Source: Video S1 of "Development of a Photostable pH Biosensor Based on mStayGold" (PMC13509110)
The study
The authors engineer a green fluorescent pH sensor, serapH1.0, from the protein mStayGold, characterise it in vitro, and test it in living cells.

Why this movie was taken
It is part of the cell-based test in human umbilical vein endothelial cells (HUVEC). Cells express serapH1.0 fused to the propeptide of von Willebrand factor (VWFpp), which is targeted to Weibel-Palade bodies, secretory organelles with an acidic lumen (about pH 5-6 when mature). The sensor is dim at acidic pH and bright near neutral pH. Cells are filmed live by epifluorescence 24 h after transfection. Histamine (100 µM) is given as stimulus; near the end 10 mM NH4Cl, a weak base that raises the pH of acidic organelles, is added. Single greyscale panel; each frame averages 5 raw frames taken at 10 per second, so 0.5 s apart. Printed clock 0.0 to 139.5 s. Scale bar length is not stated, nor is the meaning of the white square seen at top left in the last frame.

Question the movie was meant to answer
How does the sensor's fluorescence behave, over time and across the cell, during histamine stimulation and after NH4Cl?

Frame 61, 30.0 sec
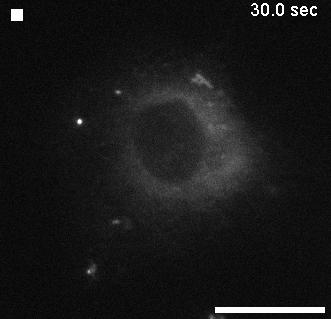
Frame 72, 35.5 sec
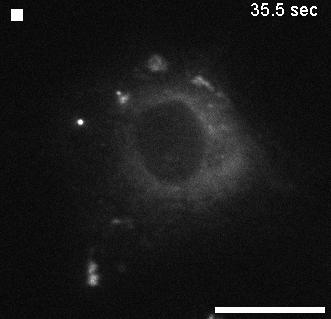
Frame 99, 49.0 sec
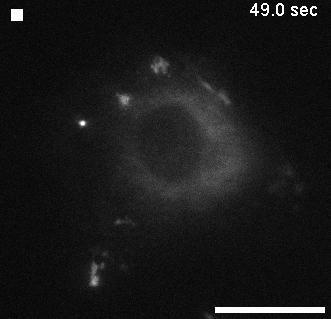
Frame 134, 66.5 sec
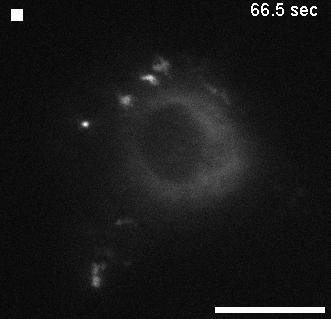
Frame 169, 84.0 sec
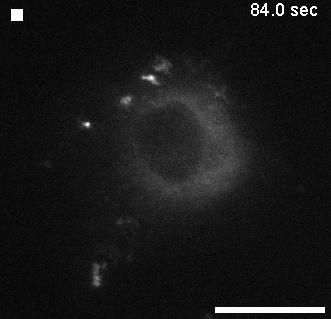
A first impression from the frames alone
One opened site keeps its cargo concentrated for well over a minute and never regains signal with weak base. The frames show a spot that flashes at 28 s, stays compact while most other sites spread, dims slowly to about half its peak by 119 s, and dims further instead of recovering when closed granules light up. It is known that reacidified sensor should regain brightness in NH4Cl. Inference: the lumen stayed near neutral behind a restricted pore with slow leakage, or the propeptide core is immobile in a fully open granule. Local bleaching of a very bright spot or a shift in depth could contribute. Why this site differs from its neighbours is unexplained.

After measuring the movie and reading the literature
An opened granule that keeps its cargo
After histamine, one secretory granule of a human endothelial cell opened but kept its fluorescent cargo in a small spot for over a minute without brightening in a weak base, and most opened granules counted in the three cells also lost their cargo slowly.

What could not be tested comes first. No movie probes pore access, cargo mobility or depth, and Figure 5 of the source could not be opened. The mechanism is therefore open.

A fused Weibel-Palade body loses its acidity at once and usually its propeptide within seconds. The site flagged here lights abruptly at 28 s and stays a small spot to the end. The reader saw this correctly, within limits: the core is clipped until about 93 s, the remaining signal at 119 s is 0.43-0.58 of peak depending on method, and the spot lengthens and drifts.

Is it open? In NH4Cl, granule-free ER, reported near pH 7.2, brightens 1.87 fold in this cell, and seven closed granules 4-8 fold. This site falls to 0.61. Across the three movies none of 23 unclipped opened sites exceeds 1.13. A sealed lumen at or below ER pH should have gained, so I infer exposure to the bath; 6 of 15 such sites in s004 do rise slightly, so full equilibration is not shown for all.

Is it bleaching? ER under the same light loses 0.0013/s early and nothing measurable later, against 0.0084/s for the site. Focus probably contributes, since tracked sites dip together at 121.5 s.

Is it special? No. Among bright sites followed for 60 s after peak, 20 of 22 keep at least half (4 of 6, 6 of 6, 10 of 10). That list favours lasting sites, so I also searched for brief flashes: 8 of 110 onsets halve within 5 s, and 67 of 89 watched long enough have half-times over 60 s. These automatic counts contain some duplicates and mis-tracks.

The counts also narrow the explanation. A lingering kiss through a non-expanding pore is published for about 10% of fusions (PMC3843139). It may fit this site but not most sites here. Propeptide that stays immobile in post-fusion granules (PMC4169479), cargo held at the surface, or a cool bath are alternatives; the imaging Methods read do not state temperature. Published half-times are 2.56 s at 37 C and 15.6 s at 18 C (PMC3214045), shorter than most here.

So retention of propeptide in an opened, rounded granule is known. What is left is a possible excess of slow sites with this reporter, in three example cells chosen by the authors and without a control tag. I give that 12%. Faster fading in NH4Cl was seen in this cell only (3 of 3 sites) and is dropped. An acid pulse with FRAP, at stated temperature and beside VWFpp-EGFP, would decide.

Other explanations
1. Focus or depth change as main cause of dimming, about 10%, likely a contributor. For: all tracked sites dip at 121.5 s, blur at 137 s, inward drift. Against: no isotropic widening.
2. Bleaching as main cause, about 7%. Against: ER rate; in s004, 10 of 10 sites keep 0.74-0.90 over 60 s. For: an immobile spot cannot be refilled as ER may be, and illumination may differ between movies.
3. Resealed and reacidified, about 5%. Against: no gain in NH4Cl. Resealing after most cargo had left is harder to exclude.
4. Sealed granule already at or above neutral pH, about 3%. NH4Cl need not brighten it; but onset is abrupt and loss continuous.
5. Display clipping hides fading: true of the core to about 93 s, but unsaturated wings and the fit confirm persistence.
6. Cargo stuck on the cell surface outside a collapsed granule: not separable here; included in the best class.

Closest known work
Nearest: PMC4169479 (passages opened). WPBs left after transient exocytosis keep some or all cargo, collapse to swollen spheres, and propeptide-EGFP in them is mostly immobile (3 of 22 experiments with slow recovery by the text). Same organelle, cargo and rounded form; differs in EGFP, FRAP and trapped dye. Left as new: only the pH-sensor readout with NH4Cl on opened sites, and a higher share of slow sites.
PMC3843139 (passages opened): collapse to a sphere with propeptide-EGFP retained, described as rare; lingering kiss about 10% of fusions, pore about 12 nm.
PMC3214045 (passages opened): propeptide-EGFP half-time 2.56 s at 37 C and 15.6 s at 18 C with ionomycin; much faster than most onsets here.
PMC5558267 (passages opened): most fused WPBs persist as distinct structures.
PMC6166140 (passages opened): restates lingering kiss.
Babich et al. 2008 (Blood), the primary lingering-kiss report, is cited by these but did not come up in search and was not opened.

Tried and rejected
The idea that this site is unlike its neighbours: rejected by counts. The idea that NH4Cl speeds cargo loss: 3 of 3 opened sites in this cell fade 2.6-2.9 times faster, but the one usable s003 site does not (-0.0163 before, -0.0143/s after), and s004 gives no support; dropped.
Measurements that conflict: in a check isolated s004 ratios reach 1.23 (5.60 for one failed track) and s003 site (179,13) gives 1.21, against 0.79; the a check tracks moved 3-9 px. Gaussian fits for s003 and some s004 sites hit their bounds. A fixed ER box fell 0.0083/s, matching the site, but the cell edge retracts through it, and the whole-cell level does not fall so. Sites with a closed granule lighting beside them were not counted as recovery.

